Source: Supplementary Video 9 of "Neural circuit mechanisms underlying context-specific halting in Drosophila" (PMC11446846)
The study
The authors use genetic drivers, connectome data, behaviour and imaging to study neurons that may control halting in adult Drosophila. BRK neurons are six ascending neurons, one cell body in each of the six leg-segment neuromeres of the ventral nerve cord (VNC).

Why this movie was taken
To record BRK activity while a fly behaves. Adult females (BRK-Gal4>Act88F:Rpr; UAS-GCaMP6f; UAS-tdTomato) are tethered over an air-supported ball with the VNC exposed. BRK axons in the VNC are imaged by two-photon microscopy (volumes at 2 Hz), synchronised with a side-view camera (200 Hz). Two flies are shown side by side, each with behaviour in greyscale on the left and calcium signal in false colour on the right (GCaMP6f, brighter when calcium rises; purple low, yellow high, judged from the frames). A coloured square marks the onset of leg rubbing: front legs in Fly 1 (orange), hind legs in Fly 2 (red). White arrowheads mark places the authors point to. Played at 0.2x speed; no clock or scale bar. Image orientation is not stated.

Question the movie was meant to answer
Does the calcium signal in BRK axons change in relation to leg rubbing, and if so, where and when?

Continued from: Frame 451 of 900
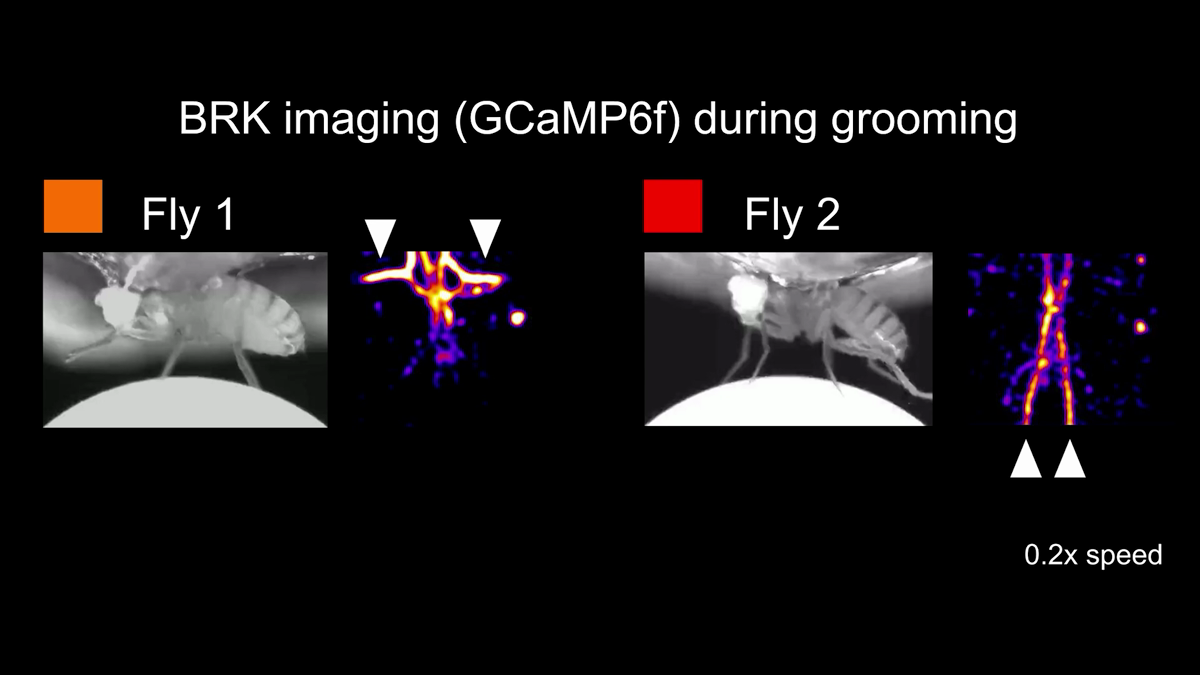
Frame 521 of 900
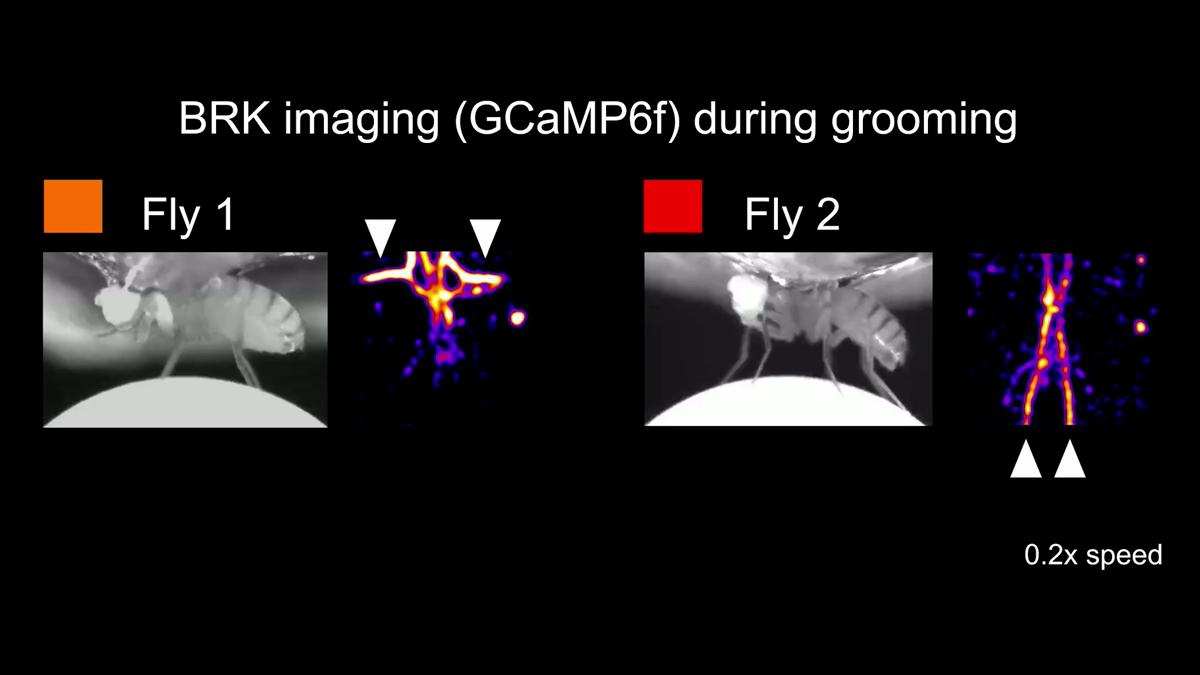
Both flies end their rubbing, but in different ways: Fly 2 returns to standing, while Fly 1 switches from front-leg rubbing to what looks like head sweeping. In the first third of the interval, Fly 2's hind legs swing down from their stretched position behind the abdomen and settle onto the ball; all its visible feet then stay almost still. It is now halted without rubbing, although the onset marker remains on. At about the same time, Fly 1 pulls both front legs from beneath the head and folds them up against it, and thin tips, probably tarsi, pass repeatedly in front of the face. Both legs then reach out briefly below the head and fold back. In other flies, front-leg rubbing and head sweeping alternate in bouts (PMC8694699). Fly 1's supporting feet stay planted through the switch.

BRK calcium has not refreshed, but Fly 2's dimmer hind branches, which I read as variation within a bout, may instead mark its end. Timing within a half-second volume is too coarse to be sure. The next volume matters: a further fall while Fly 2 stands would link the BRK signal to rubbing rather than to immobility alone, and in Fly 1 it is the first test of whether sweeping recruits BRK axons as strongly.

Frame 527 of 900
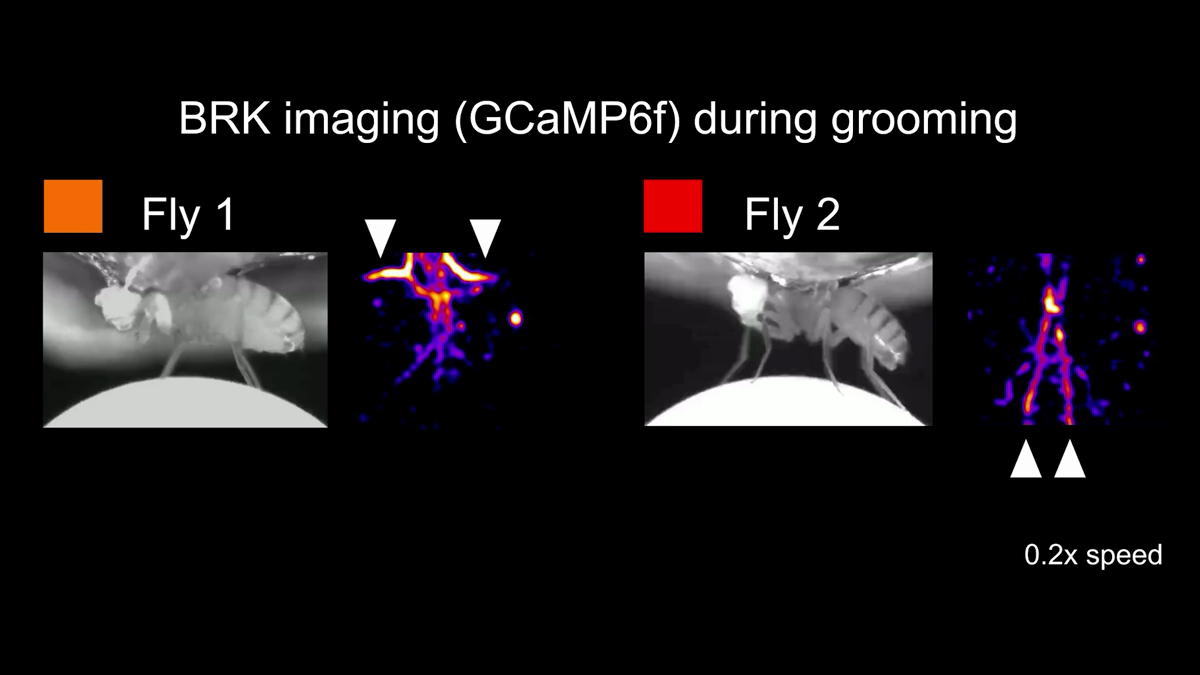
BRK activity in Fly 2 falls further while the fly stands still, which ties the hind-leg signal more closely to rubbing than to immobility. The calcium volume has refreshed: both arrowed hind branches are thinner and much dimmer along most of their length, with only short bright stretches left, and the anterior tract dims too, apart from two hot spots. Its feet have not moved, so this fly is halted without high hind-leg BRK calcium. Resting support on planted legs probably needs less BRK drive than balancing while two legs rub. GCaMP6f decay makes the fall lag the end of firing. A focus shift may contribute, since an isolated spot beside the tract dims and fine side processes become clearer.

In Fly 1, whose front legs have turned from rubbing to head sweeping, the arrowed branches ease from their peak: one stays near the top of the range for most of its length, while the other loses about two-thirds of its displayed signal toward its outer end. Thin posterior processes return weakly. Front-leg BRK axons therefore stay active for a fourth volume, but perhaps less strongly during sweeps than during rubs.

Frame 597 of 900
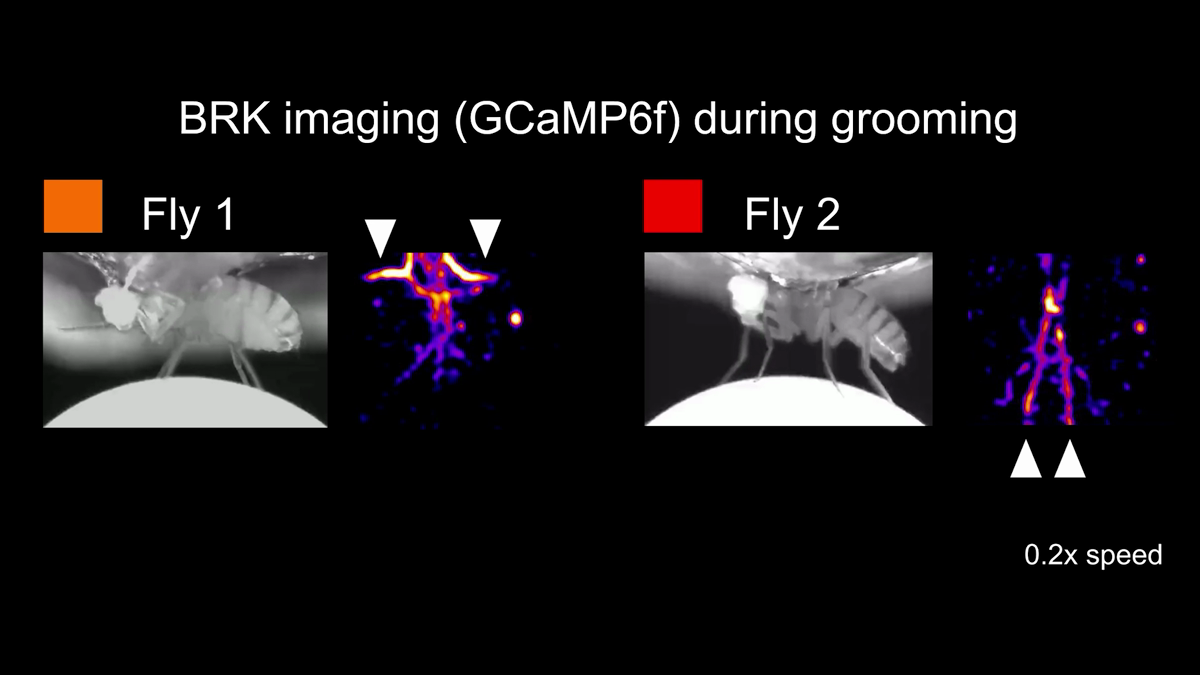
Fly 1 keeps grooming with its front legs while Fly 2 simply stands, so both flies suppress stepping but only one still moves a leg pair rhythmically. In Fly 1, the front legs repeatedly reach forward, fold back against the head and neck, and reach out again. They come together below the head midway through, as in rubbing. A thin tip also shows intermittently above the head, either a tarsus or a displaced antenna, so head sweeps are probably mixed in. The middle and hind feet hold their places throughout, so front-leg joints flex and extend freely while the supporting legs resist that motion. Any BRK brake must therefore act selectively across legs or joints.

The calcium picture has not refreshed in either fly. Several leg movements fit within one volume, so BRK imaging cannot separate rubbing from sweeping here. Fly 2's continued stillness makes its next volume a cleaner test of BRK activity during standing, with less residual GCaMP signal from rubbing.

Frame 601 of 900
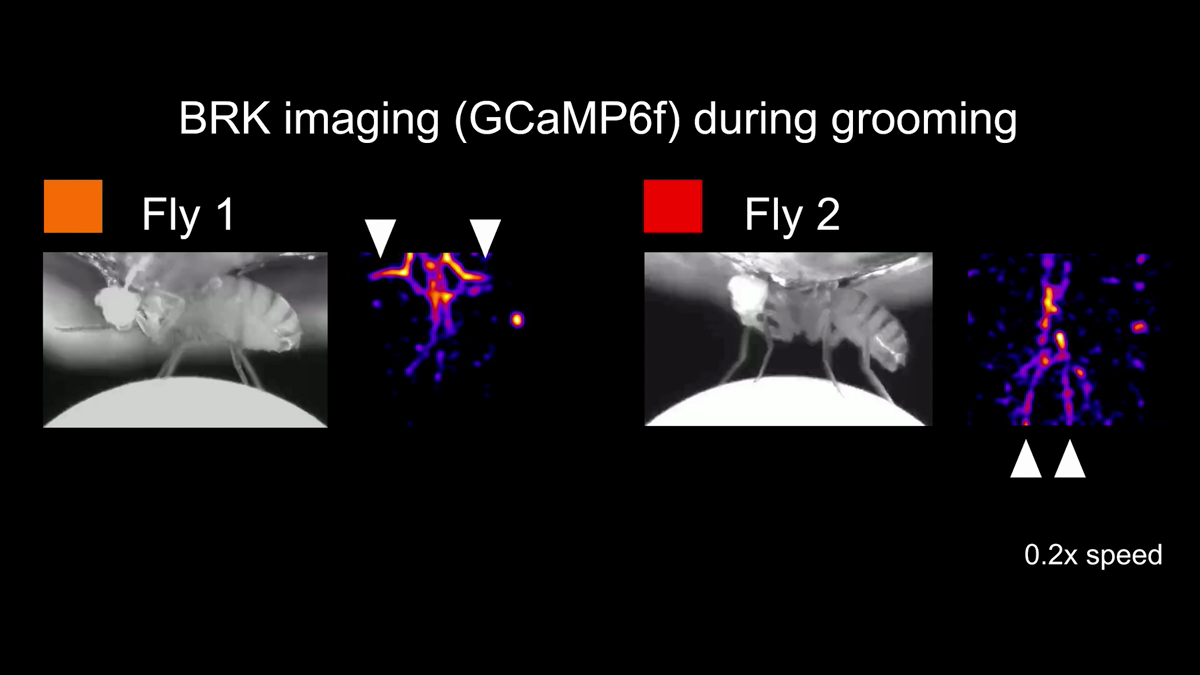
BRK activity falls again in Fly 2 as it keeps standing, and it drops sharply in Fly 1, by about half on the display scale in both front-leg branches. The calcium volume has just refreshed, while the legs barely move over these few frames. Fly 2's hind branches have broken into dim, beaded stretches, although midline hot spots persist. With more time for GCaMP6f to clear, this strengthens the link between hind-leg BRK activity and rubbing: planted legs can hold a stationary fly without the earlier high signal.

In Fly 1, both arrowed branches remain continuous but are thinner and no longer saturate, continuing the easing that began one volume earlier, after the front legs left sustained rubbing for head sweeps. A front leg is still stretched forward off the ball, so grooming has not visibly ended. BRK drive may be lower during reaches or head sweeps than during rubbing, or the bout may be winding down. The midline tract, the isolated spot and the posterior processes dim together with the branches, so a focus shift could contribute; the spot has followed the branches since onset, so its dimming alone is no separate sign of one.

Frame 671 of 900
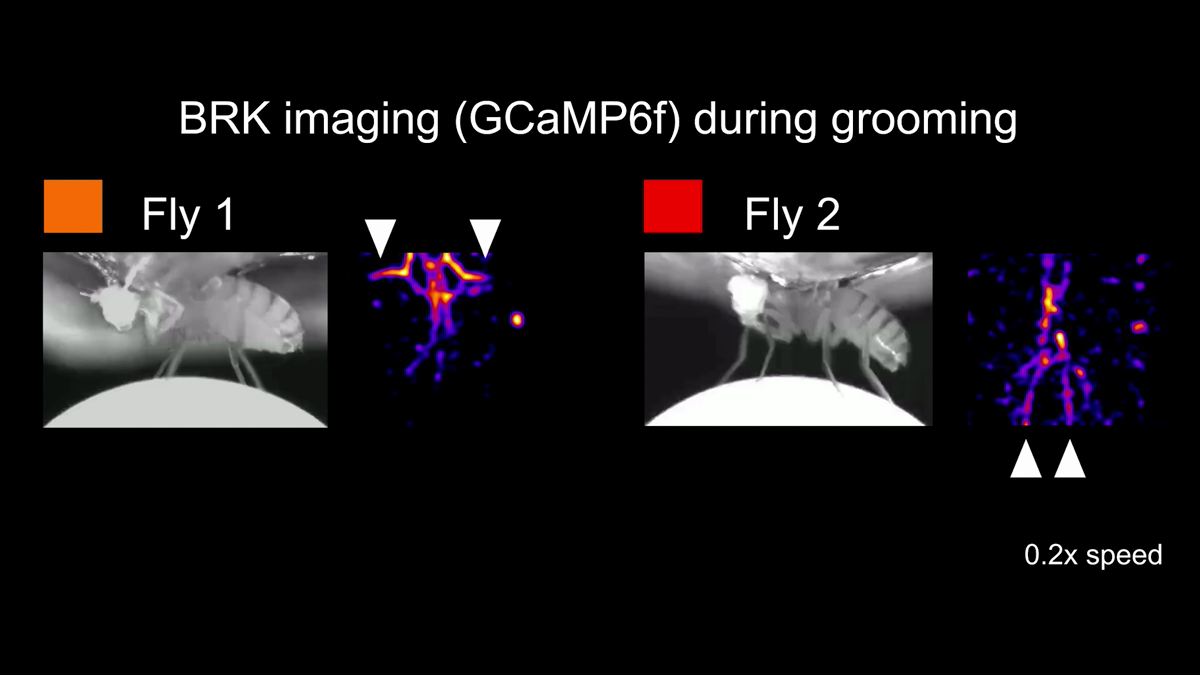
Fly 1 is still grooming, now in a regular cycle that looks more like head sweeping than pure leg rubbing. A front leg stretched ahead of the head swings down, folds back against the head, then reaches forward, drops and folds back again. The thin tip above the head shows when the leg is folded and is gone when it is fully extended. This makes a tarsus sweeping over the head, or an antenna pushed by it, more likely than a fixed displacement. If volumes are half a second apart, one cycle lasts roughly a third of a second, too fast for BRK imaging to resolve.

The repeated cycles weaken my suggestion that Fly 1's bout was winding down when its BRK signal eased; a shift from rubbing to sweeping remains possible. Its middle and hind feet stay planted, so stepping is still suppressed.

Fly 2 stands without visible leg movement. BRK calcium has not refreshed in either fly, so it adds no new evidence.

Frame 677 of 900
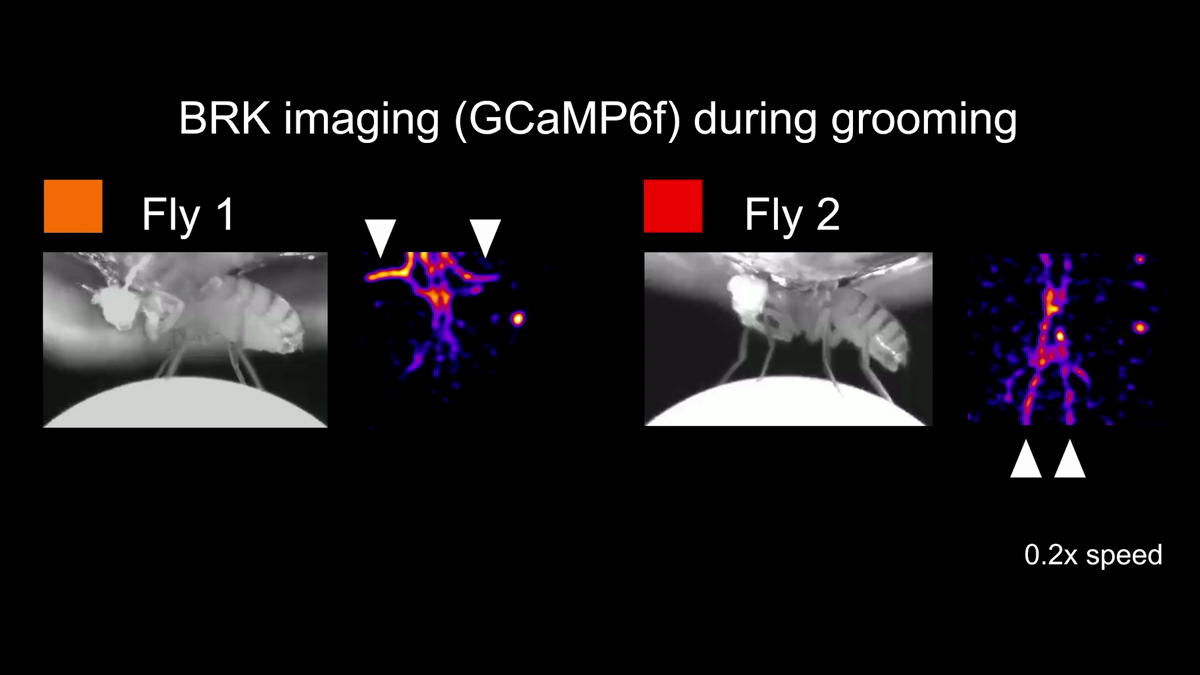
BRK activity in Fly 1 becomes lopsided while the front legs keep grooming. The calcium volume has refreshed: one arrowed branch is thicker and brighter, close to the top of the range, while its partner has dimmed, especially toward its outer end. If each branch reports mainly one front leg's BRK cell, the two may be driven unequally when the legs make different movements, as in head sweeping. The side view cannot match a branch to a leg, and a slight tilt of the tissue could also do this. Strong signal on one side after the easing I noted at frame 601 does suggest that BRK drive persists through the bout.

Fly 2 still stands without visible leg movement, and its hind branches stay well below their rubbing level. One is slightly brighter and more continuous, but an isolated spot beside the tract brightens too while the midline hot spots shrink, so noise or a focus shift is likelier than renewed firing. Hind-leg BRK signal has therefore stopped falling, probably near its resting level.

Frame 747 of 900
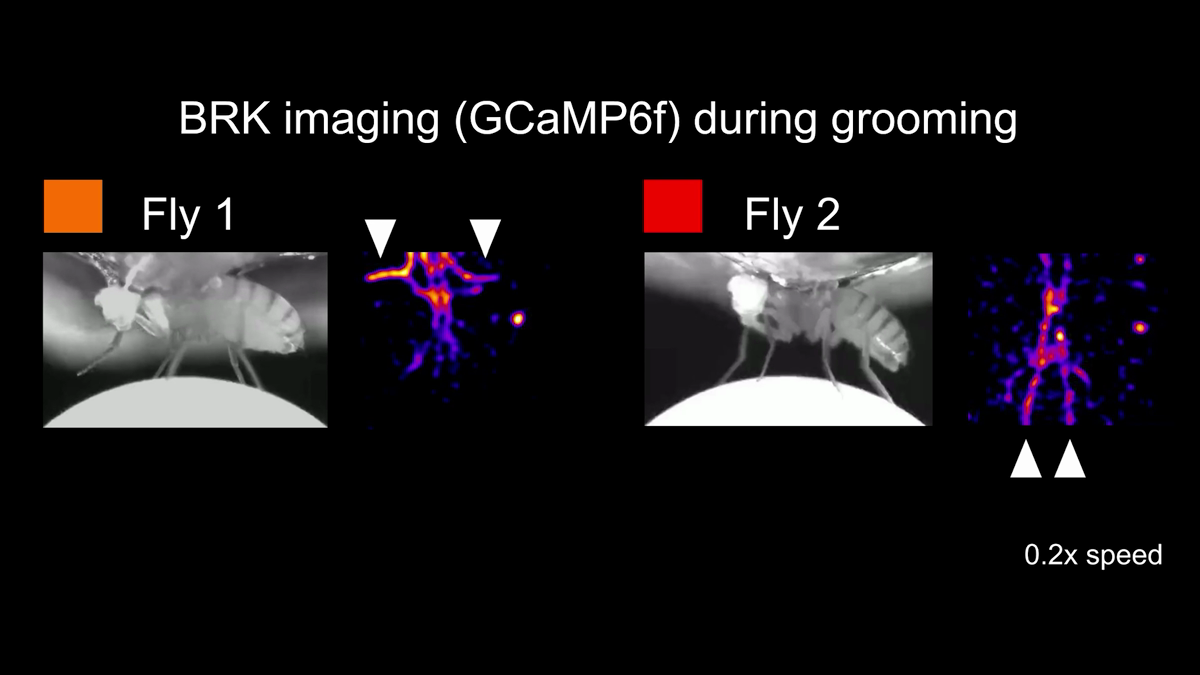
Fly 1 now alternates between sweeping its head and bringing its front legs together. From the folded posture, the front legs reach forward below the head and stay extended for about a third of the interval, where two nearly parallel legs can be seen, as expected for rubbing. They then fold back, and the thin tip returns, first near the top of the head, then lower in front of the face, before the legs extend again. This downward path supports a tarsus sweeping the head over a displaced antenna. It also refines my "more like head sweeping" reading: sweeps and rubs are probably interleaved. In other studies of fly grooming, sweeps gather debris and leg rubbing clears it.

The middle and hind feet stay planted, so stepping remains suppressed across both actions. Fly 2 simply stands. BRK calcium has not refreshed, so Fly 1's lopsided signal is still a single volume and cannot be assigned to either action.

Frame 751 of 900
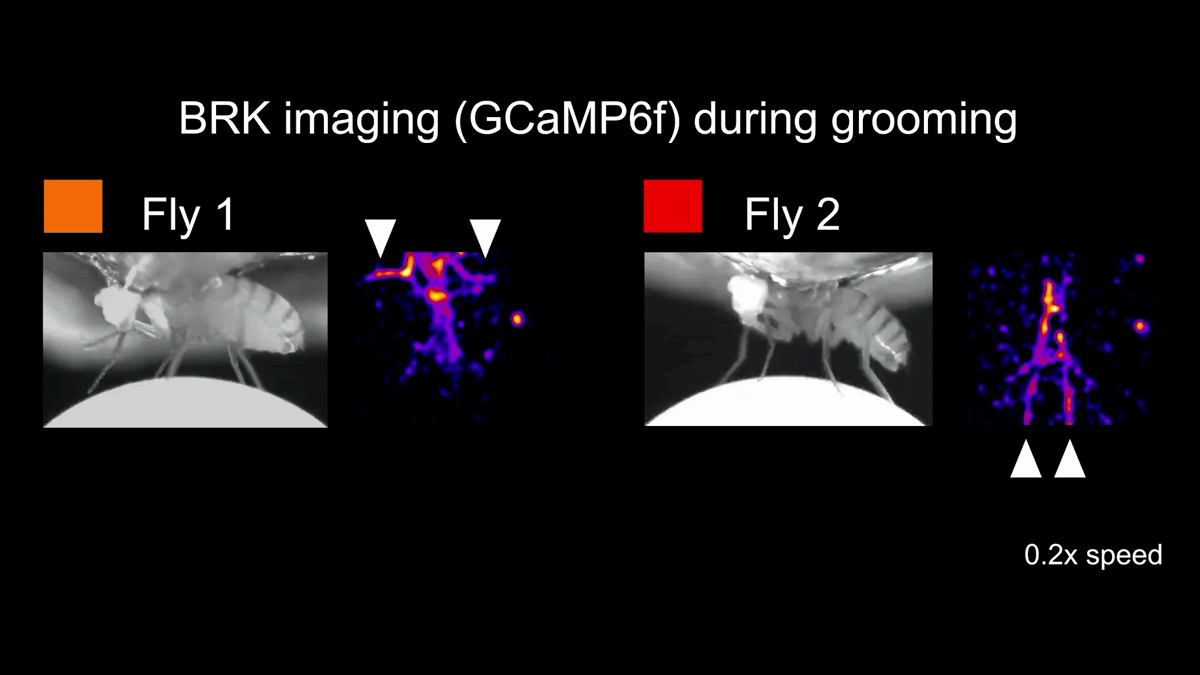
BRK activity eases in Fly 1's front-leg axons as its front legs change posture. The calcium volume has refreshed: the stronger arrowed branch stays hot near the tract but dims toward its outer end, while its partner, already low, weakens a little near the tract. The same side has now led for two volumes spanning several grooming cycles, so the imbalance is less likely to be noise in a single volume, though tissue tilt remains possible. Meanwhile, one front leg drops toward the ball as the other stays forward beneath the head. Fly 1 may be ending the bout or only between strokes, and I wrongly suspected an ending at frame 601. Diffuse signal broadens around the posterior tract, so a focus shift may contribute.

Fly 2 still stands. One hind branch brightens near its far end while the other dims and breaks up, and its midline hot spots change shape. This unpaired change, without leg movement, fits fluctuation around a low level better than renewed hind-leg recruitment.

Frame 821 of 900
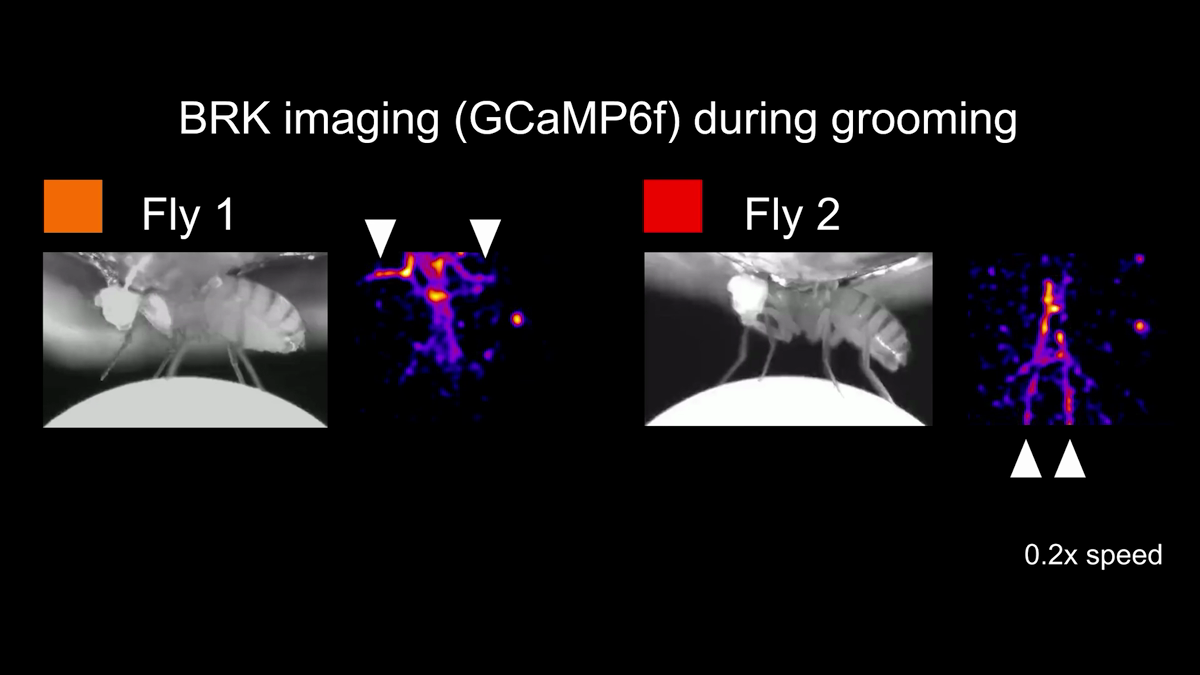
Fly 1 pauses its front-leg grooming and then sweeps its head again, so the posture at frame 751 led into a pause rather than an ending. In the first half of the interval, one front foot comes down to the ball and the other leg lowers beside it, off the ball. The pair then stays nearly still for about a fifth of a second, drifting slowly with no rubbing strokes. The legs then fold up against the head again, and a thin tip, probably a tarsus, appears in front of the face, rises toward the top of the head and drops again before a leg extends downward. The tip moves both ways within one stroke, as expected of a leg sweeping over the head, though an antenna pushed by it is not excluded.

The middle and hind feet remain planted through both the pause and the sweep, so the supporting legs stay locked whether or not the front legs are moving. Fly 2 stands still. BRK calcium has not refreshed in either fly, so it cannot show whether BRK drive drops during such a pause.

